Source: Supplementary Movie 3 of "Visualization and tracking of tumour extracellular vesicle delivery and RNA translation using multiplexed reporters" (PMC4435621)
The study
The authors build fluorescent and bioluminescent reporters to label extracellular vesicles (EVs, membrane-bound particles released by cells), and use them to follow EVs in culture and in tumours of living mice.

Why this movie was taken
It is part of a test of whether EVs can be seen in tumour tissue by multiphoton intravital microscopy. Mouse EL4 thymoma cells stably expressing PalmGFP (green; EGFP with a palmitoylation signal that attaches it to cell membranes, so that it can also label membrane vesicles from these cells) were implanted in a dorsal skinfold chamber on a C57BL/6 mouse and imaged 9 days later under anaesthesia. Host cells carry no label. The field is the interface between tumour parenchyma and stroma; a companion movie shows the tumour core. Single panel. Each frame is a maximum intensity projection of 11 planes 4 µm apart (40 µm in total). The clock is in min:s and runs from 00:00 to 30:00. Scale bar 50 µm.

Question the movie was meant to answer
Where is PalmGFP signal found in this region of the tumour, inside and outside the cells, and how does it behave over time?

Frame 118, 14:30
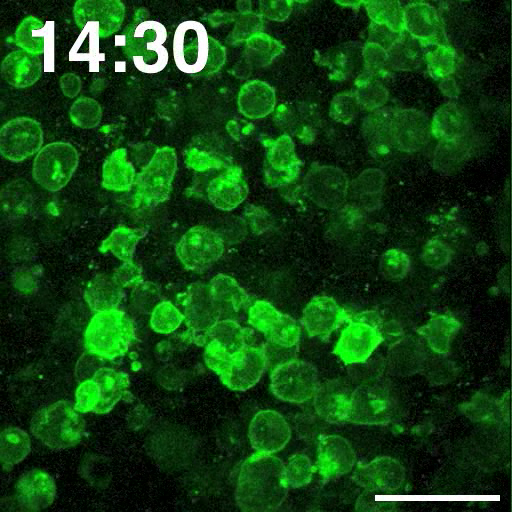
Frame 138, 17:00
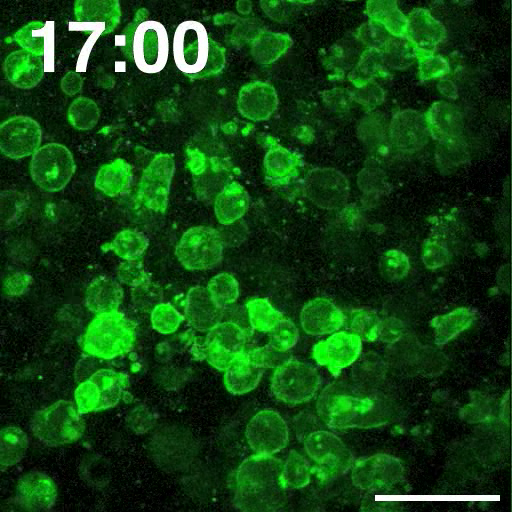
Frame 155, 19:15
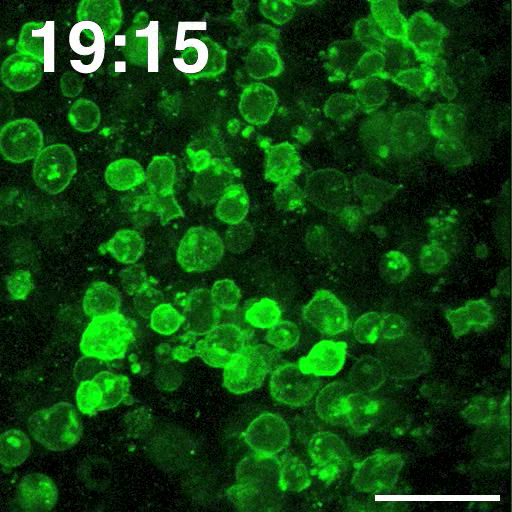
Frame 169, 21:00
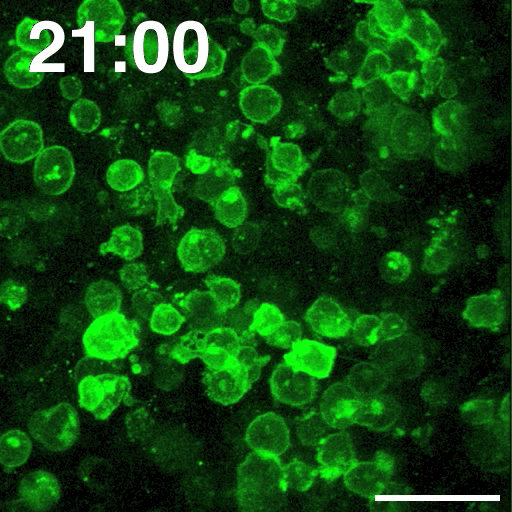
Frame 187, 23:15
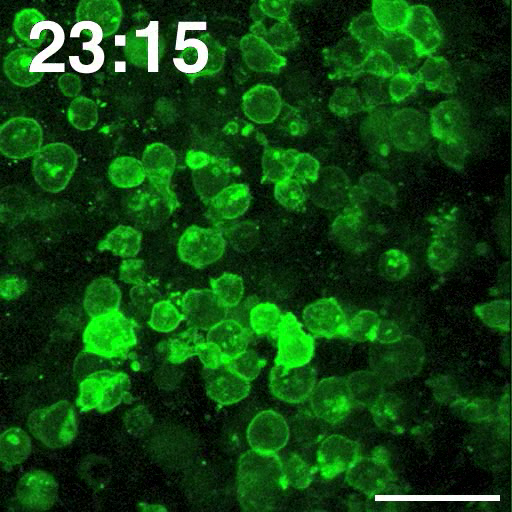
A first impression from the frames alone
Small groups of PalmGFP puncta cross about 40 µm together, outlining the path of an unseen carrier. The notes record two or three puncta keeping a spacing of a few micrometres over about 40 µm in 2.5 min, with pauses and turns, and a second group covering a similar distance in under 2 min. Free vesicles would disperse by independent diffusion, and steady flow would not explain the turns. The likeliest reading is an unlabelled motile host cell carrying tumour-derived membrane in or on itself. If so, the movie shows uptake and export by stroma through negative contrast. The carrier is inferred, not seen.

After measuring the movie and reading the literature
Tumour specks ride together, already reported
In 2 of 2 places checked, small groups of glowing tumour-derived specks hop about 40-50 µm together across dark gaps in a mouse tumour, possibly carried by an unlabelled moving cell that is never seen; the paper itself circles one of these groups and gives the same reading.

The carrier in this finding has not been seen. No host cell is labelled, the movie is a 40 µm projection, and a search around both groups for a dim rim or a dark shadow found neither. What is seen is joint movement in 2 of 2 named groups, in one tumour.

At the edge of this tumour, dark gaps between labelled cells hold many green puncta. From 14:30 to about 17:15, two or three dim puncta cross one gap. The authors' own circle on them gives about 50 µm of net travel in 2.75 min, with pauses and one sharp bend. From 23:15 to 25:15 a brighter pair crosses another gap, turning three times and ending 48 µm away. Where the members can be separated cleanly they stay about 1-4 µm apart. Of 12 neighbouring puncta, 10 moved no more than 2 µm on either axis; two near the second group ranged up to 3-4 µm. The whole image shifts by less than half a pixel between timepoints, so this is not drift.

Are the links real? For the bright group, yes: a blind detector recovers it, and 200 time-shuffles produced essentially no chain as long. For the dim group the same test is not informative, because dim movers are dense enough to link by chance. A stricter pair-chain test recovered neither group and was not significant for long travel. The dim group therefore rests on eye and on the authors having linked the same spots.

The best explanation is an unlabelled motile host cell carrying tumour membrane in or on it, at about 70%. Free particles would separate, and flow would not obviously pause and bend beside still neighbours. A tumour cell is unlikely, since even a dim one has a rim about 60 grey levels above the gap. Against it, single steps reach 45 µm/min, fast for a crawling leukocyte, and a narrow vessel at another depth remains possible. Cell type, uptake versus attachment, and export are untested.

None of this is new. Supplementary Movie 5 circles the first group, Fig. 5c subpanel 2 shows it, and the text proposes a 'motile, non-visualized cell population, such as tumour-infiltrating immune cells'. All nine supplementary figures were viewed and none shows this experiment. A related study reports tumour vesicle cargo in neutrophil- and macrophage-marker cells. What remains is a second example, with measurements.

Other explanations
Flow in a narrow vessel or lymphatic at another depth, about 10%: explains fast steps; against, pauses and bends and nearly still neighbours, but neighbours may lie at another depth. Cannot be tested in a projection.
Puncta tethered to each other, or drawn by a thin process or an EL4 cell below detection, about 10%: explains constant spacing; against, no rim.
Wrong links between unrelated puncta, about 9%, mostly for group 1: dim movers are dense enough for chance chains. Against: the authors independently linked the same spots, and group 2 passes the shuffle test.
Drift, splice or compression, about 1%: excluded by still neighbours and small image shift.

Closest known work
PMC4435621, the source (passages opened; Fig. 5 and Movie 5 viewed): same group 1, same time window, same inference. Left over: group 2 as a second example, and the measurements here.
PMC4448148 (passages opened): tumour EV cargo reported in CD45+, Gr1+ and F4/80+ host cells, and intravital EV release. Same idea of host uptake; differs in that the passages read do not show puncta groups riding on a moving unlabelled cell.
PMC6555099 (opened, no matching passage) and PMC9384993 (abstract opening only): related topics, not tests of this.

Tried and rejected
Carrier rim or dark shadow: not found in 2 of 2 groups, so 'negative contrast' is not visible. Reversal of group 1: withdrawn. Pair-chain test: failed to recover either group, and not significant for longest chain or long net travel. Single-spot chain test: positive for group 2 only; uninformative for group 1. Same-frame close pairs exceed time-offset pairs, 120 against 24-51, but local patchiness may contribute, and it does not show joint travel. A fixed threshold for control movies was replaced by a noise-scaled one. Other gaps at 23:00-25:45 gave single movers, not an equally clear group. Literature searches: no closer case than the source.

